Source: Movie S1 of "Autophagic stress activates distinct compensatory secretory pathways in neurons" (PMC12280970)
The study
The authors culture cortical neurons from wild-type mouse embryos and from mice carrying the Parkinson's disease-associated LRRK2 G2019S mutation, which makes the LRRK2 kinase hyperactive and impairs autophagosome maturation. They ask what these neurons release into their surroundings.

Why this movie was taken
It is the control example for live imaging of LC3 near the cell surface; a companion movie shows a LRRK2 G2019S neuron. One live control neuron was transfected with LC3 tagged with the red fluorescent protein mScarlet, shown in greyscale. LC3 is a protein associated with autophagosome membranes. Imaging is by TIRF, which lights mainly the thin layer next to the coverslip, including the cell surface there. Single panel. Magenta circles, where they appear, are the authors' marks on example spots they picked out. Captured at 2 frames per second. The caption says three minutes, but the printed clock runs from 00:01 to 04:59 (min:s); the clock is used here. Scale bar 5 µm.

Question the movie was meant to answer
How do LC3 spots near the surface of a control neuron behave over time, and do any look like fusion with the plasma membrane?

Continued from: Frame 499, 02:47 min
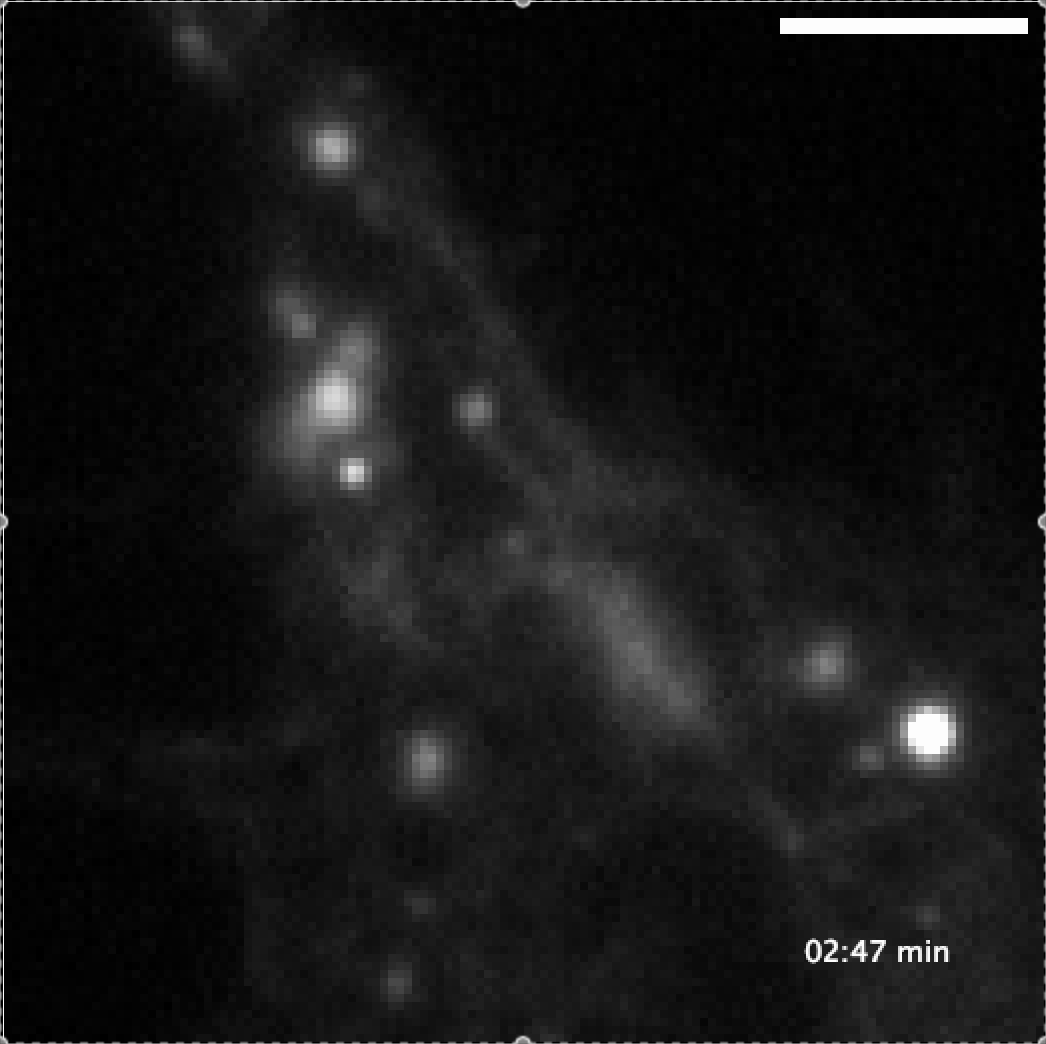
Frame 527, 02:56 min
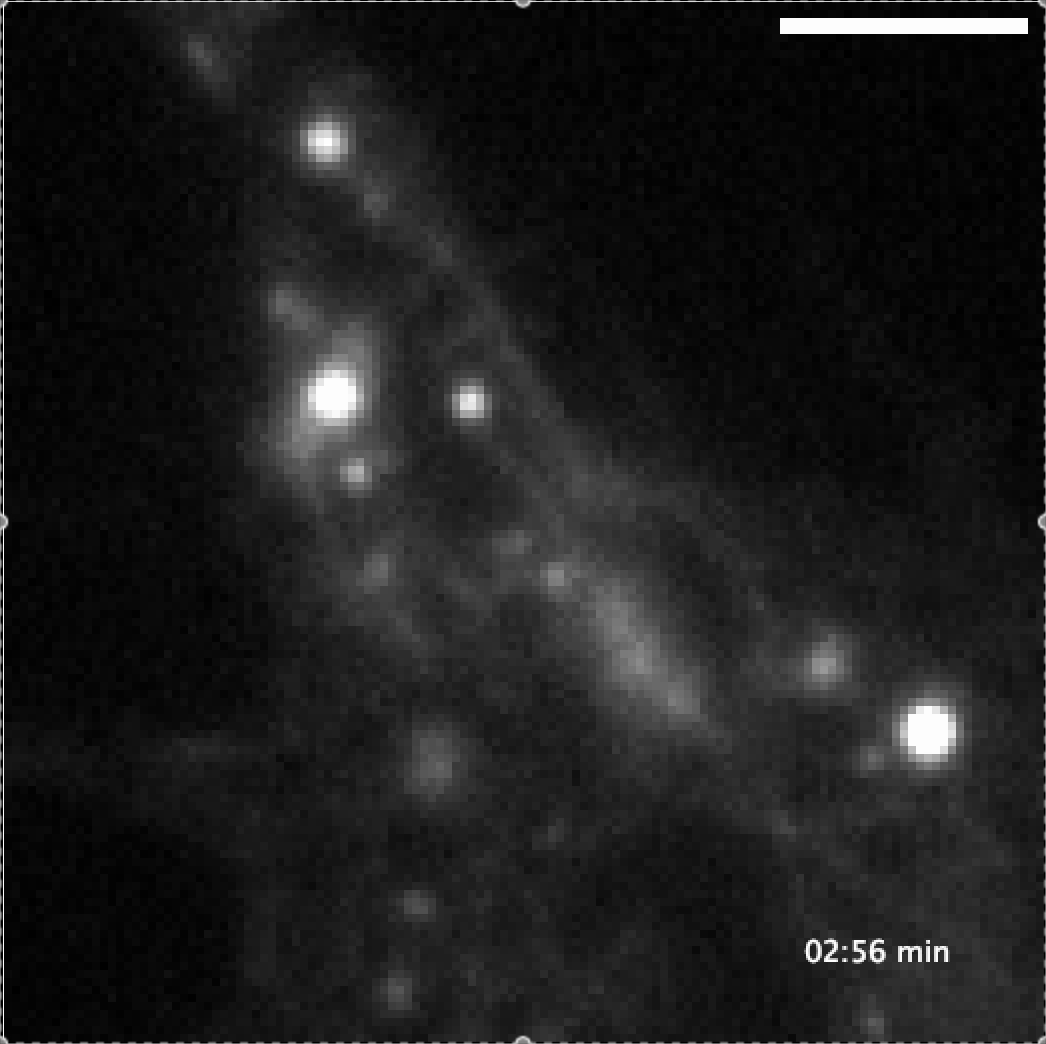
The neuron's membrane layer regains signal as a whole, by about a third from 2:47 to 2:56, with cytosolic LC3 rising alongside the compartments. This is probably recovery of focus or excitation, so the earlier shared dimming was neither release nor bleaching. The large compartment on the LC3-poor patch's flank brightens no more than that. The one at the tapering end and the small one between the patch and the upper edge gain somewhat more than the field, with no more than about 0.2 µm of sideways movement, so they may also have settled closer to the membrane.

Other compartments go against the recovery. The companion about 1.5 µm from the large one dims over several seconds to about half its contrast and only partly recovers, so it probably moves in depth independently.

A compact spot returns at the end of the LC3-rich strand by about 2:50 and persists, so its loss at 2:46 was probably a reversible retreat; a newly arriving organelle remains possible. The compartment in the broad region fades and blurs over several seconds, as before, without a flash or halo. Because the field is brightening, this loss is its own; tilting or lifting still explains it better than fusion.

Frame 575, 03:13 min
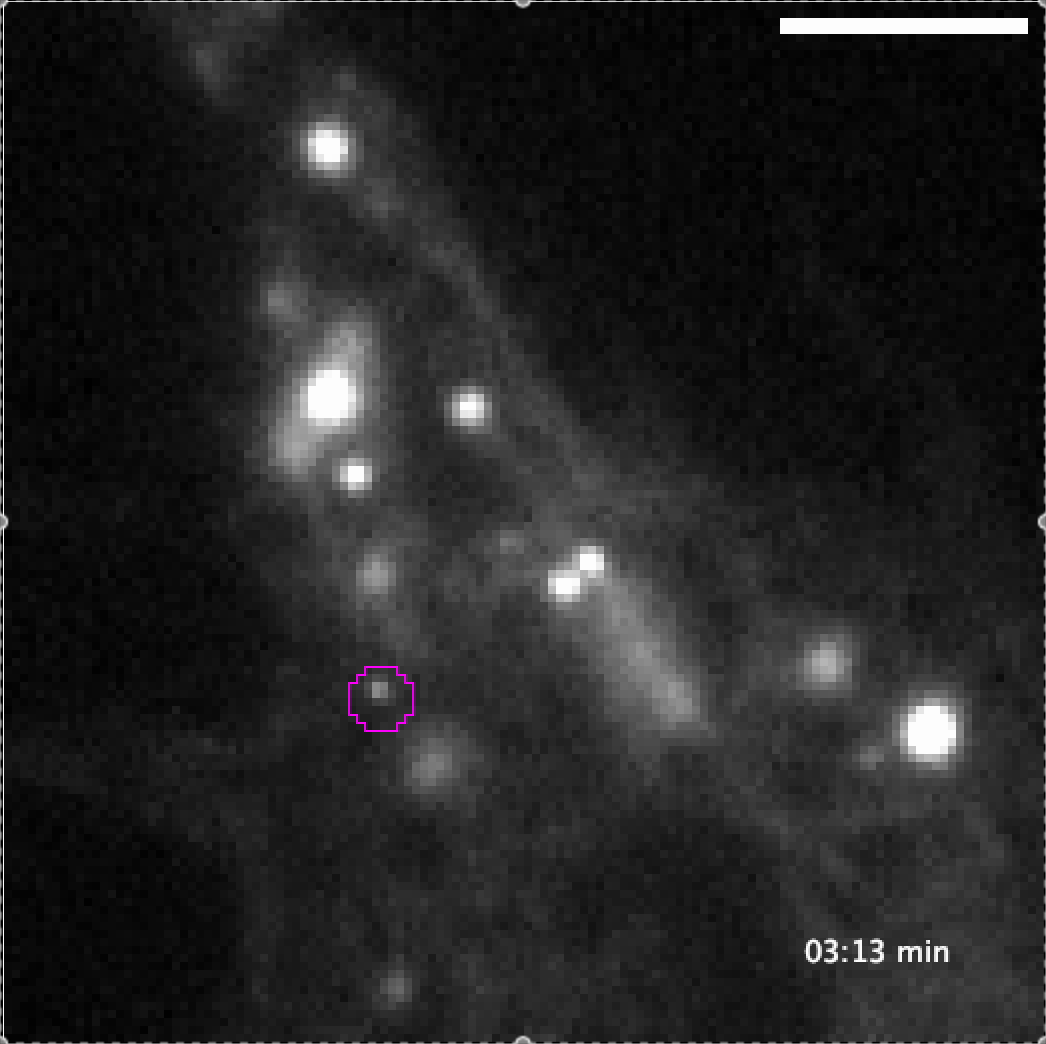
The neuron brings a pair of LC3 compartments to the membrane at the end of the LC3-rich strand. The spot already there changes little until 3:07; a brighter one appears about 0.7 µm away by 3:10, and by 3:13 the original is bright too. The original does not dim as its neighbour appears, so simple fission is unlikely. An existing organelle has probably arrived from deeper or along the strand. A local drop of cytoplasm toward the coverslip could have brightened both, since nearby compartments also brighten slightly by 3:13, but far less.

The authors' circle marks a much fainter, smaller compartment. Its site is empty at 2:56; a spot is visible by about 3:00, climbs over some ten seconds and peaks near 3:12, gaining far more than the surrounding cytoplasm and drifting only about 0.15 µm. A burst that stays in place is what the authors look for as presumed fusion, but this rise is slow for a fusion flash. Settling or tethering close to the membrane fits as well, and gradual LC3 recruitment is possible. It has not yet spread or vanished.

Near the lower margin, one small spot fades by about 3:02 without a visible halo, so retreat remains likelier than release.

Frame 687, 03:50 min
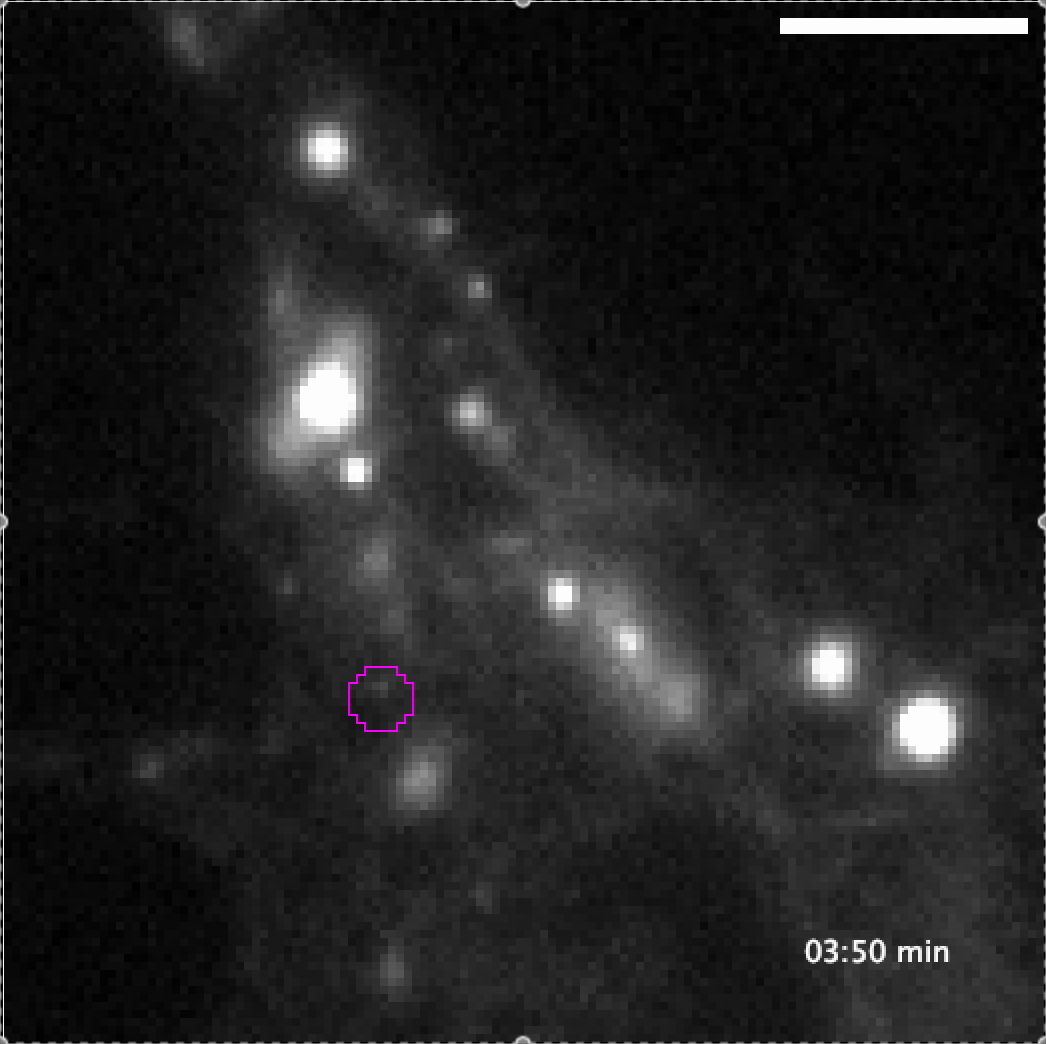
The neuron slowly loses the circled LC3 compartment from its membrane layer. The spot keeps most of its brightness until about 3:25, then fades in place, falling to about a third by 3:45 and to a faint trace at 3:50. The field dims only about a tenth meanwhile, so bleaching is not enough. It stays above half its peak for about 40 s with almost no drift, which fits the authors' stated rule for a presumed fusion: a stationary burst lasting 10–120 s with no spot travelling away. The slow rise and decay without a flash or spreading halo also fit an organelle settling and retreating, or LC3 leaving its membrane.

The compartment in the broad region, still dim and diffuse at 3:25, sharpens and about doubles by 3:34, dips and is rising again by 3:50, so its earlier loss was reversible.

The pair on the LC3-rich strand separates. One member dims at 3:25, recovers by 3:31, then leaves and appears inside the strand, about 1.7 µm from its partner by 3:50. Its net speed, near 0.1 µm/s, suggests stop-and-go motor transport or drifting cytoplasm. The partner dims at 3:44 and recovers, so it was not emptied.

Two small spots lie along the upper edge at 3:50, near sites where spots also appeared at 3:25, possibly pauses on a shared track.

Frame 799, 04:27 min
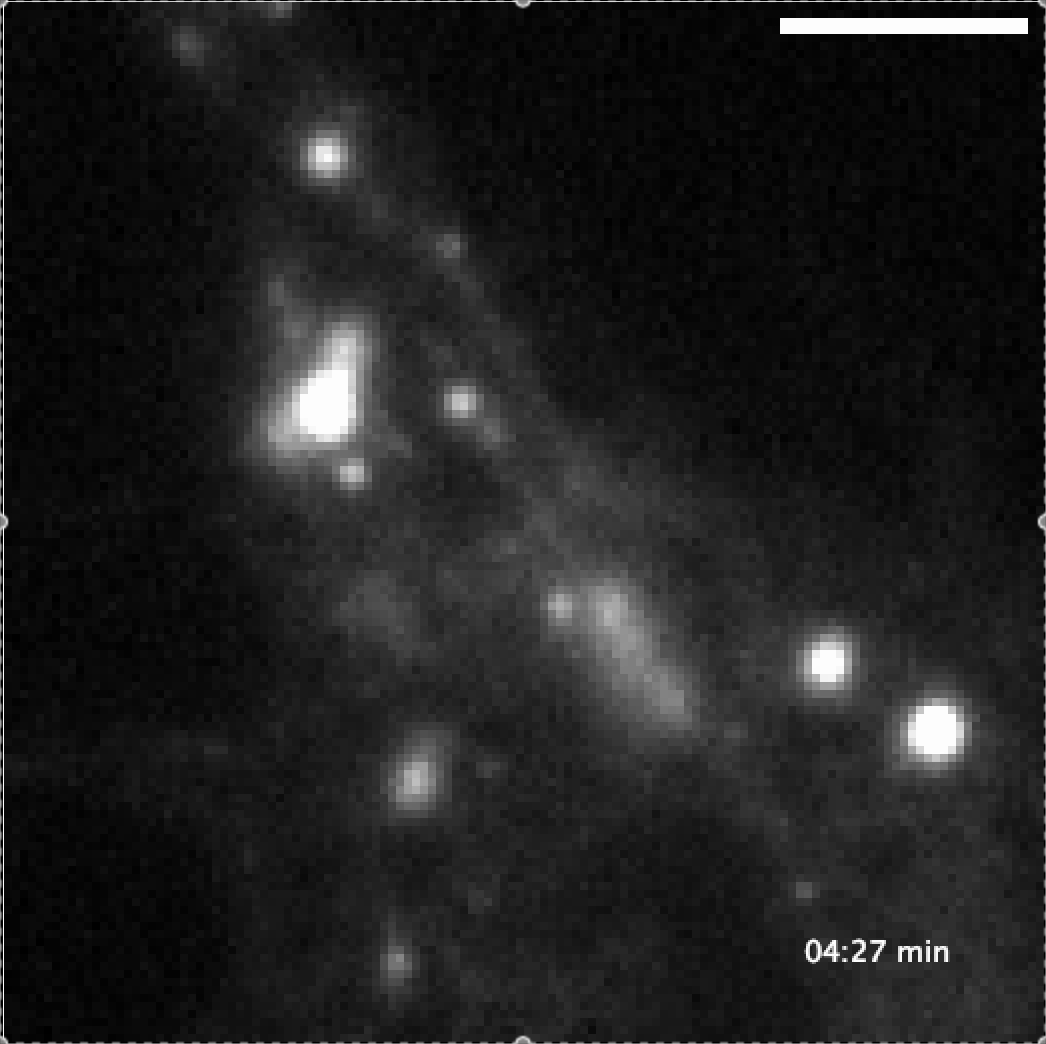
The neuron keeps its largest LC3 compartments near the membrane, while the circled one does not recover. A faint remnant persists at its site to 4:27, with about a quarter to a third of its peak contrast and almost no drift. Complete emptying or travel away is therefore less likely than partial retreat or incomplete release.

Beside the nearer of the two large far-flank compartments, another spot stays in place and behaves more abruptly: faint from about 3:53, it flares for some six seconds around 4:03, falls by more than half within two seconds, and is lost by 4:17. It shows no halo, so fusion and a brief approach to the membrane look alike here.

At the LC3-rich strand, the mobile compartment runs about 1.3 µm outward by 4:17, dimming as it goes. A bright spot is back within the strand a second later and drifts inward as it fades by 4:27. This looks like bidirectional motor movement or a tethered excursion, although two organelles could alternate. Two spots on the upper edge draw from about 1.5 to 0.8 µm apart by 4:02; one is lost by 4:27.

The large haze-surrounded compartment extends a bright lobe toward the tapering end from 4:14, probably a neighbouring organelle settling beside it, though tubulation is possible.

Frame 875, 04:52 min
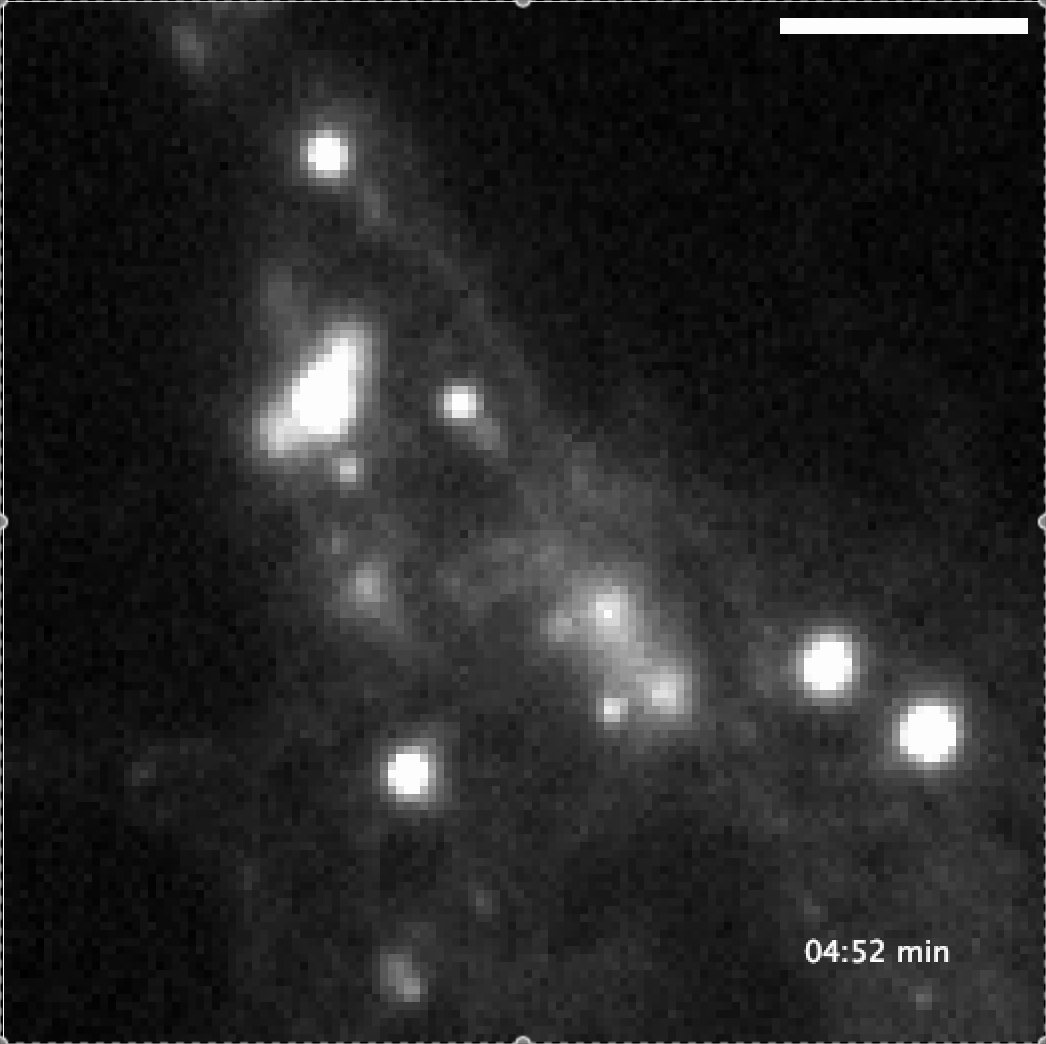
The neuron moves a small LC3 compartment out to the margin of its LC3-rich strand and parks it there. A compact spot is distinct within the strand by 4:36, moves about 0.7 µm by 4:40 and 0.5 µm more by 4:44, then holds its place and most of its brightness to 4:52. That looks like a short transport run, or cytoplasmic drift, ending in tethering. It sets out from close to where the mobile compartment faded at 4:27 and reaches the place that one visited at 4:17, so it is probably the same organelle on a repeated path, though continuity is unproven.

Below the strand, a compact spot appears abruptly at about 4:48, stays within about 0.2 µm for two to three seconds and is gone by 4:51. Its sudden start and end in place are fusion-like, but it is shorter than the authors' 10–120 s window, leaves no halo, and could be an organelle briefly touching the membrane.

Two broader spots also sharpen within the strand, one from 4:40 and one by 4:52, so some of its diffuse signal probably comes from organelles that were slightly out of the TIRF layer.

The compartment in the broad region changes from dim and elongated to bright and round by 4:36, with little sideways movement, again showing that its dimming was not release. A companion beside the strand fades from 4:40 but remains visible without a halo, favouring retreat over full fusion.

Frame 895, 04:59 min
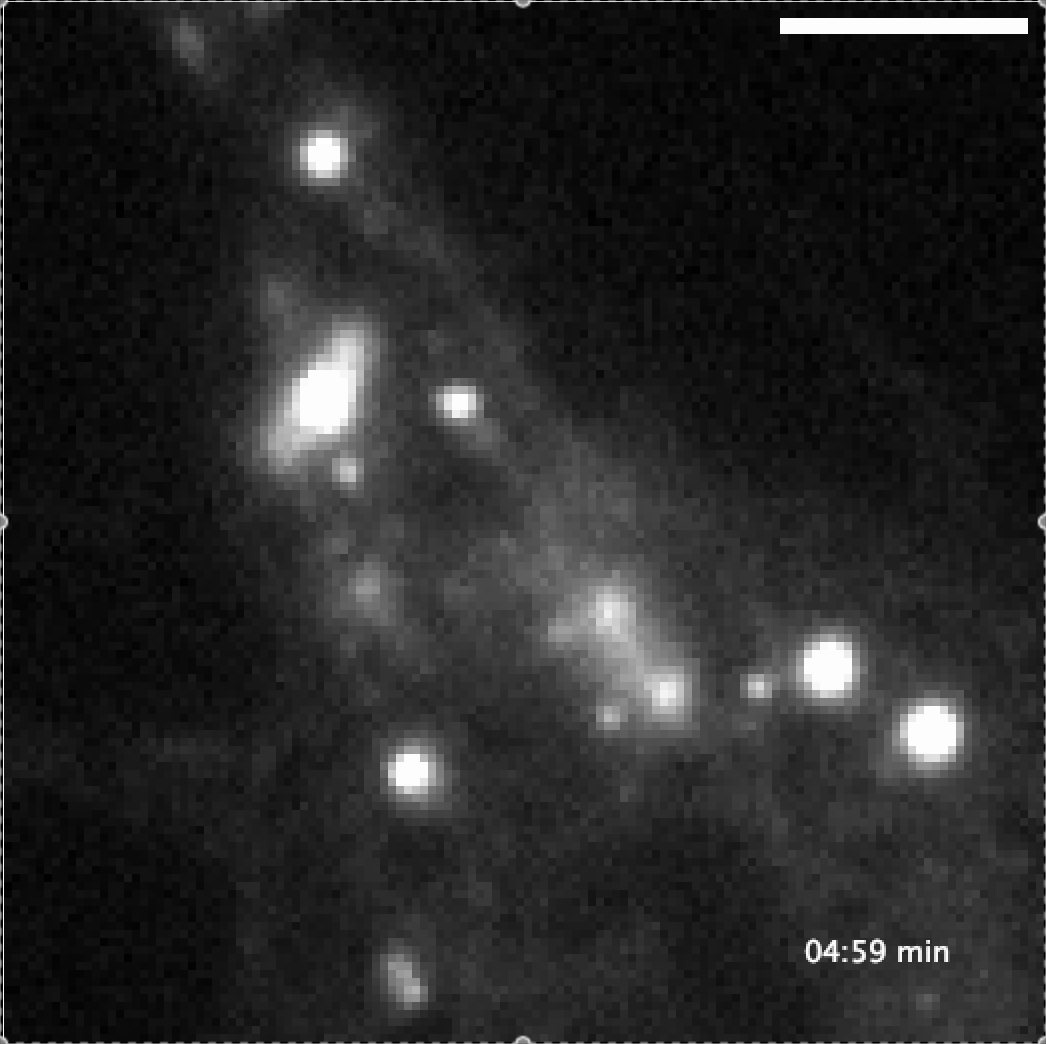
The neuron ends the recording still exchanging small LC3 compartments at its adherent surface while the large ones remain. Between the LC3-rich strand and the nearer of the two large compartments beyond it, a faint haze gives way to a compact spot by 4:56. It is brightest near 4:57 and persists with little movement, about 1.4 µm from that large compartment and half a micron from the spot that flared near 4:03. An existing organelle probably settled toward the membrane, since this is too fast for assembly; if it is the same one returning, the earlier flare was not a release.

The compartment parked at the strand's margin dims mostly by 4:55, then stays faint but visible within about 0.2 µm of its place. Its partial loss without a halo favours slight retreat over complete release, and its parking now looks less stable than I suggested. The brightest spots in the strand hold or sharpen, so defocus alone does not explain it.

Across the recording, this control neuron shows docking, swaying and short transport, with little that looks like fusion. The circled spot fits the authors' rule for a presumed fusion, yet a faint remnant is still in place at the end, so release is not proven.

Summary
The neuron keeps LC3-positive compartments, probably autophagosomes and later autophagic organelles, near its adherent membrane, and mScarlet-LC3 reports them above a soluble cytosolic pool. About a dozen are present at 00:01. The largest, at the tapering end, on the LC3-poor patch's flank and on the far flank, stay nearly in place to 04:59, probably tethered. Smaller ones appear, fade and return over seconds to tens of seconds, often while neighbours do the opposite, so they probably move in depth independently. The compartment in the broad region dims and recovers repeatedly (2:17–2:26, 2:56–3:50, 4:27–4:36), so it was not emptied. Some compartments run: one about 1.1 µm at 0:54–0:58, and one probably motor-driven along the upper edge at 2:36–2:40, near 0.7 µm/s. A circled spot appears by 3:00, peaks near 3:12, fades from 3:25 and leaves a faint remnant. Later, compartments gather in the LC3-rich strand and a second large one stands out on the far flank. The whole field also loses about half its signal between 2:40 and 2:47 and largely regains it by 3:20, which is probably focus or excitation rather than biology or bleaching.

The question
The movie answers this partly. In this control neuron, LC3 spots mostly dwell, sway in depth or shift short distances, and fusion-like events are few. The circled spot (3:00–3:50) fits the authors' rule for a presumed fusion, a stationary burst of 10–120 s with no spot travelling away: it hardly drifts and stays above half its peak for about 40 s. It is not decisive, because it rises over ten seconds, fades over twenty, shows no halo and leaves a faint remnant. The marked bursts in the companion LRRK2 G2019S movie rise within a second or two and end just as abruptly. More abrupt here, but unmarked, are a loss at 0:54–0:57 beside the broad-region compartment, a flare near 4:03 and a stationary spot at 4:48–4:50; none shows a halo. The brief spots at 1:59 and 2:13 shift sideways, so passing organelles explain them better. mScarlet is not a strong pH reporter, and TIRF confuses retreat with release, so rare or slow fusion remains possible. One neuron gives no rate.

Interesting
1. A second large far-flank compartment emerges in bouts: haze at 00:01, a first rise around 0:45, a near doubling from 2:26 to 2:41, and a further gain by 3:25, after which it holds. The contrast rises beyond the changes in the whole field, but the cause is uncertain: LC3 recruitment, organelle clustering or settling. Alternating TIRF with widefield would separate depth from LC3 gain, and ATG13 or WIPI2 labelling would test new assembly.

2. The broad-region compartment repeatedly dims and recovers within a small area, suggesting a flexible tether, or tilting of joined organelles. I am fairly sure the loss is reversible. Two-depth imaging with a membrane marker, with actin or microtubules acutely disrupted, could test this.

3. Small compartments collect or sharpen in the LC3-rich strand by 04:59, and one visits the same place on its margin at 4:17 and from 4:44. The strand may be a docking or maturation zone, but local cell flattening is equally plausible. LAMP1 and microtubule labels plus a cytosolic volume marker would discriminate; my confidence is low.

